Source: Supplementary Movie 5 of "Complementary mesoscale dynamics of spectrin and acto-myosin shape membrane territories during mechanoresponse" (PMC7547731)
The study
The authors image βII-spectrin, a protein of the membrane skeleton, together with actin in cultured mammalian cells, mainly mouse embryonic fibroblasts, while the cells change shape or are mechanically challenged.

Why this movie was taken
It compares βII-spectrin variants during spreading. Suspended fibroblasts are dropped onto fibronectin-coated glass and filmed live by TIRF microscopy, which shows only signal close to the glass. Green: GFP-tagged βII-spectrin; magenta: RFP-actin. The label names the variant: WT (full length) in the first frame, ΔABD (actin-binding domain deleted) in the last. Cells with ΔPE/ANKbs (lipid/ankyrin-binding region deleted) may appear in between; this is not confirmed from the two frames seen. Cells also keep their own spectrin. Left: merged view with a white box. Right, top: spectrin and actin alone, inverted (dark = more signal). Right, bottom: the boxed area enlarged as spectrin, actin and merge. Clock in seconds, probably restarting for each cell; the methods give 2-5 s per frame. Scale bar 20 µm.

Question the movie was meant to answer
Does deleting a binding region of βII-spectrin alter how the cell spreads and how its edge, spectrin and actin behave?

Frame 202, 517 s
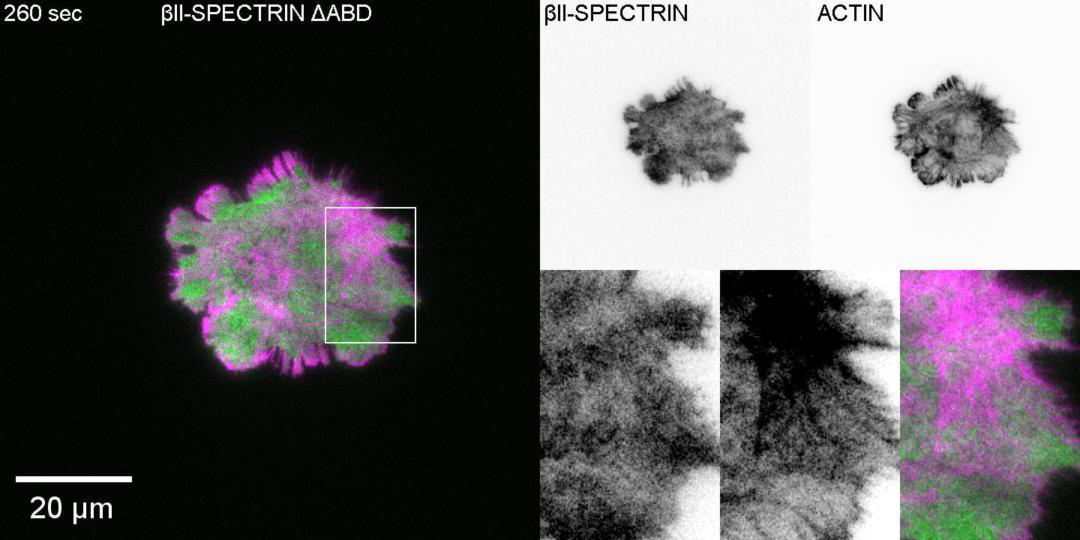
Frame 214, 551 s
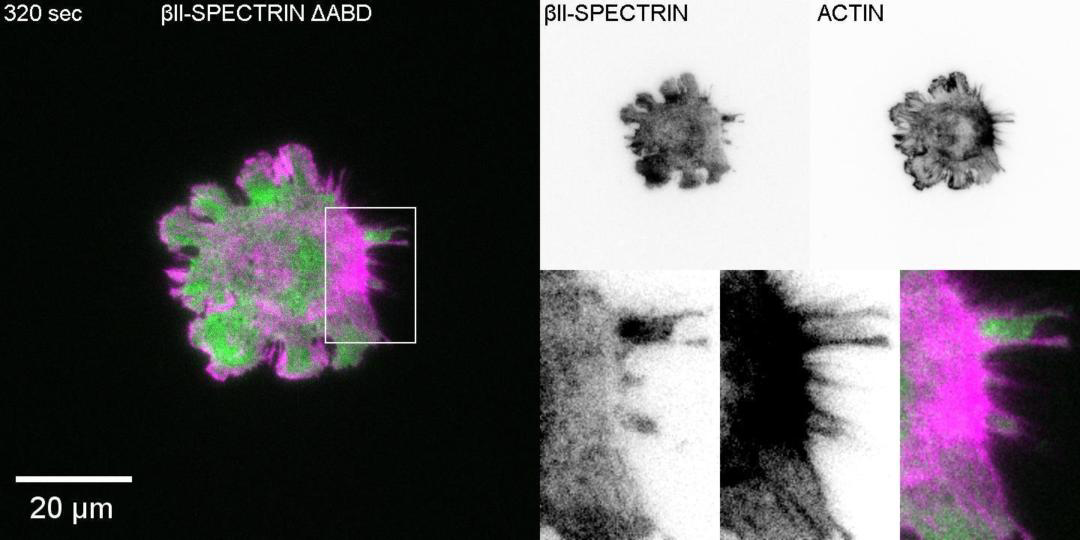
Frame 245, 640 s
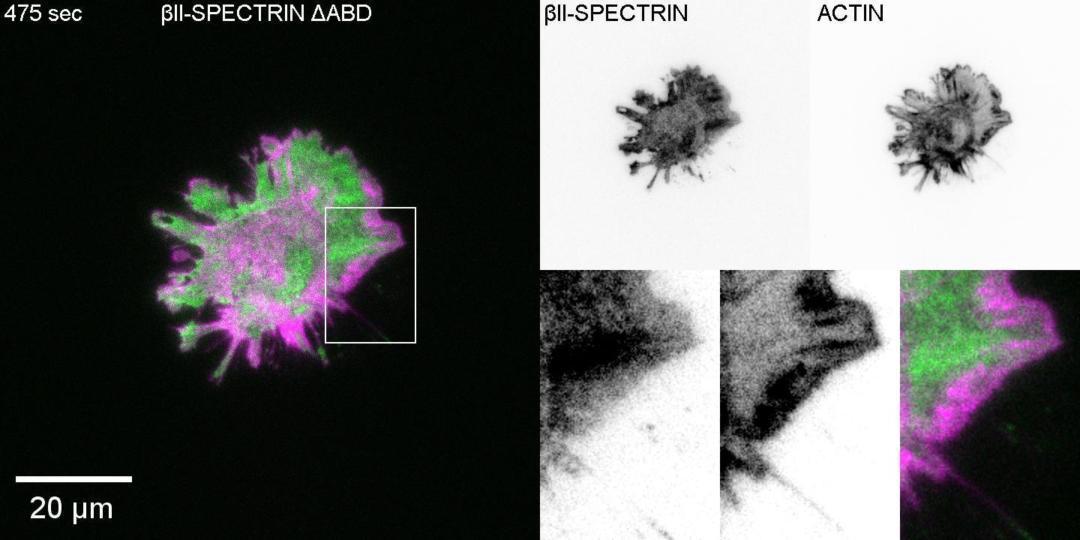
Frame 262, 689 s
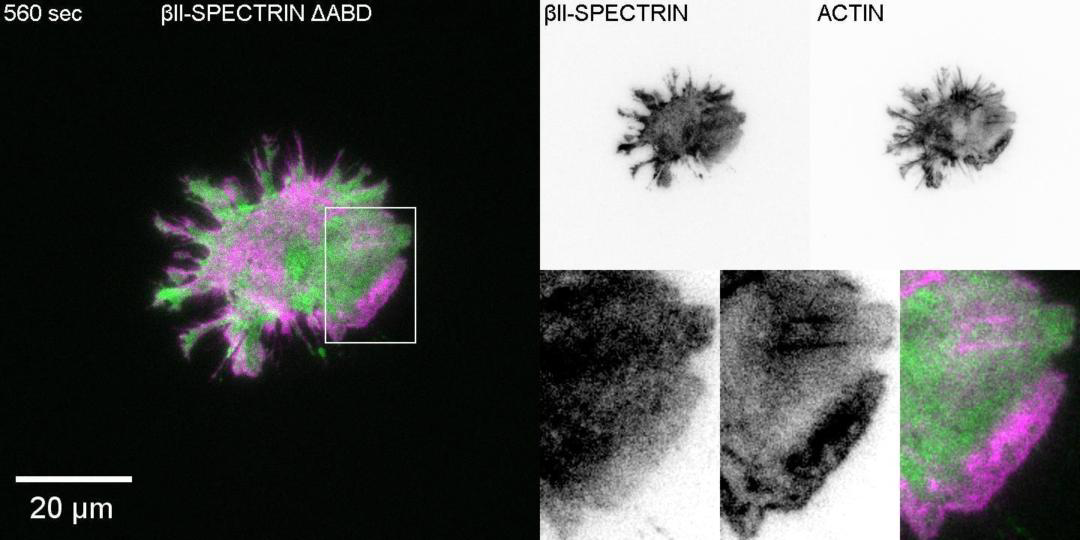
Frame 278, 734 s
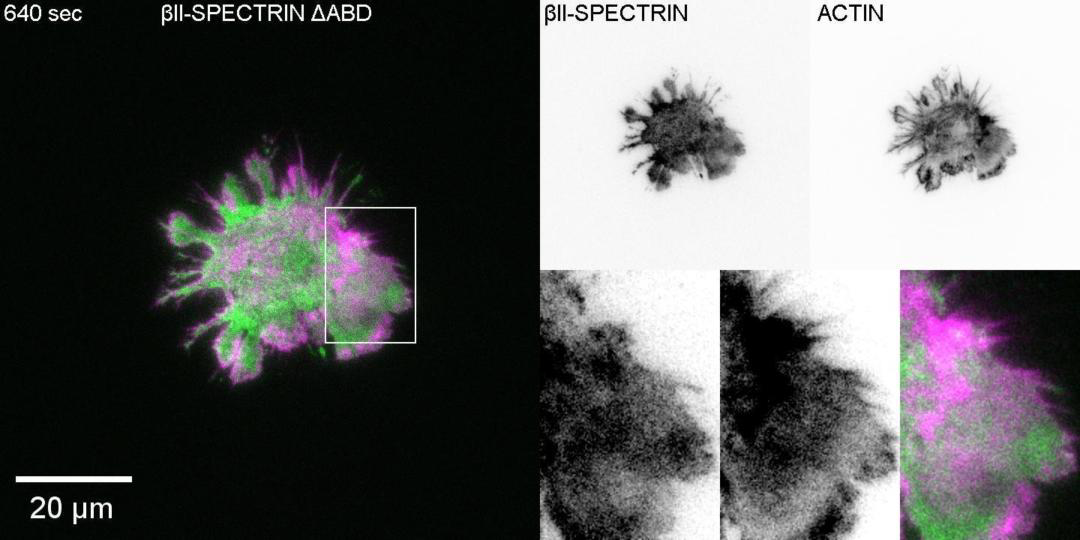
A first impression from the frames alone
The contracting actin focus appears to travel along the margin, then repeats the same path about 385 s later. The notes call this alternating protrusion or polarity flips, but the order looks regular. Seen: at frame 201 dense actin sits at the upper end of the boxed flank, at 210-214 it fills the middle, and by 227 it is densest at the lower end with a new front forming behind it. By 244 contraction is on the next margin. A second focus follows the same order: upper end at 270-278, middle at 287-295, lower end at 304-313, with a new lobe emerging behind it. Matching stages (201/278, 210/287, 227/304) are about 77 frames apart, or about 385 s on the 5 s clock. Spectrin thins where the focus sits and returns behind it. Known: rotating lamellipodial waves, circus movements and cortical oscillations occur in other cells. Inferred: an excitable or oscillating contractile zone circulates around the edge, with protrusion in its wake. Two passes, watched mainly on one flank, cannot prove a wave.

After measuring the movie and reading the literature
A contraction twice sweeps along a spreading cell
In one of six filmed mouse fibroblasts making spectrin without its actin-binding part, a band of dense actin and edge retraction swept the same way along the same half of the cell edge twice, about six minutes apart; its cause, and whether the spectrin change matters, are untested.

Untested first: these clips carry no Rho, myosin or tension reporter, and no wild-type or lipid-site mutant clip is long enough to compare. The cause of the sweep, and any dependence on spectrin's actin-binding domain, are therefore open.

What is seen is narrower. In one of six delta-ABD cells, dense actin and edge retraction swept clockwise along about half the margin, twice. The cell appears again, unboxed, as cell 1 of Supplementary Movie 6. Unwrapping its edge shows two slanted bands of retraction and actin with a band of protrusion between them. With no tilt imposed, the first actin sweep is ordered by angle with r = -0.99. The second follows after a median of 345-360 s, and both actin sweeps travel near 0.2 um/s. Surrogates with edge blocks shifted independently did not reach the tilt in 500 trials. Retraction comes first, the actin fraction peaks 30-45 s later, and protrusion follows about 180 s after retraction.

Several measurements weaken this. Retraction peaks without an imposed tilt fitted poorly, actin alone repeats less strongly (0.42), the two retraction passes differ in speed, and an opposite-tilt window also yields a fit from fewer points. Actin fraction contains spectrin, so their opposition is partly built in.

The first reader's circulating wave is only partly supported. Travel with protrusion in its wake is seen. A circuit is not: the far side has no significant linking band (p 0.20 and 0.14), though a weak one could be missed. Most fitted speeds make a full turn longer than the interval, but the fastest retraction estimate would fit it. I favour two starts at one site, about 60%. A mechanical relay, in which each failing segment overloads the next, remains possible.

It has not been repeated independently. None of the other five delta-ABD cells shows a second sweep; two show a slanted collapse, in the opposite sense and not significant after correction. Neither Movie 1 cell has significant tilt, although the untreated cell shows one slanted front by eye.

The paper reports collapse and renewed spreading, plots area loss and recovery, and arrows the actin-rich collapse. Lateral travel is absent from what I read. Sideways-travelling contractions in this spreading phase were already described (0.38 um/s, about 18 s period), as were travelling Rho and retraction waves. What remains is a slow, large example in one cell: a new case of a known kind.

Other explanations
1. Mechanical relay, one segment's collapse overloading the next (about 15%). For: fits the authors' edge-instability idea and single collapses. Against: does not alone explain the protruding wake or second pass. Cannot be separated from an excitable Rho-myosin wave here.
2. Wave circling the whole cell (about 12%). For: upper-end speed matches the interval; weak negative velocity on the far side. Against: no significant band, actin fraction not raised there.
3. Independent collapses falling in order by chance (about 8%). Against: surrogates. For: only two passes, 1 of 6 cells.
4. Optical or geometric artefact, such as footprint shift or a thick lamella in TIRF (about 5%). Against: DIC shows the lamella itself retracting and re-extending, and the bands appear in edge position, which does not depend on channel ratio. For: fixed centre makes speeds approximate; part of the actin-spectrin opposition is definitional.

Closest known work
Nearest: PMC2581916 (opened, passages). Fibroblasts entering P2 show regions of periodic contraction travelling sideways, average 0.38 um/s, in some cases round the whole circumference, slowing over time. Same: spreading phase, sideways travel, comparable speed. Different: about 18 s period and slight slowing of protrusion. Left as new: a large collapse sweep along half the margin, seen twice about 360 s apart, in one cell expressing delta-ABD spectrin. That paper cites Dobereiner 2006 on lateral membrane waves (not opened).
PMC11378911 (opened, passages): propagating waves of Rho activity and edge retraction in HUVEC, with delayed myosin II feedback; reporter imaged, no spectrin.
PMC8982894 (opened, passages): contraction waves round mouse blastomeres, 80-150 s; not spreading cells.
PMC7380942 (opened, passages): RhoA/Rac1 waves from front to rear, not along the edge.
PMC3305346 (abstract only): curvature waves along Dictyostelium edges.

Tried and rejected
Movie 5 maps: the white box spoiled the mask from about -35 to 30 deg; those values were discarded and Movie 6 used. Fixed time windows for pass 2 caught pass-1 signal and fitted poorly; replaced by a tilted window, which biases toward its own slope: the opposite-tilt window gave 13 points, r 0.80 for retraction and 12 points, r 0.51 for actin fraction; untilted windows gave -0.75 and -1.42 s/deg (18 and 12 points). Far-side linking band: not significant. Repeat elsewhere: longest-lag velocity autocorrelation 0.34 or less in cells 2, 4, 5, 6 and 0.53 for cell 3 only at the shortest lag (90 s), against 0.53 at 375 s for cell 1 whole margin. Actin-fraction tilt in cells 2-6: all p above 0.2. Cells 4 and 5 have velocity tilt of opposite sign to cell 1.

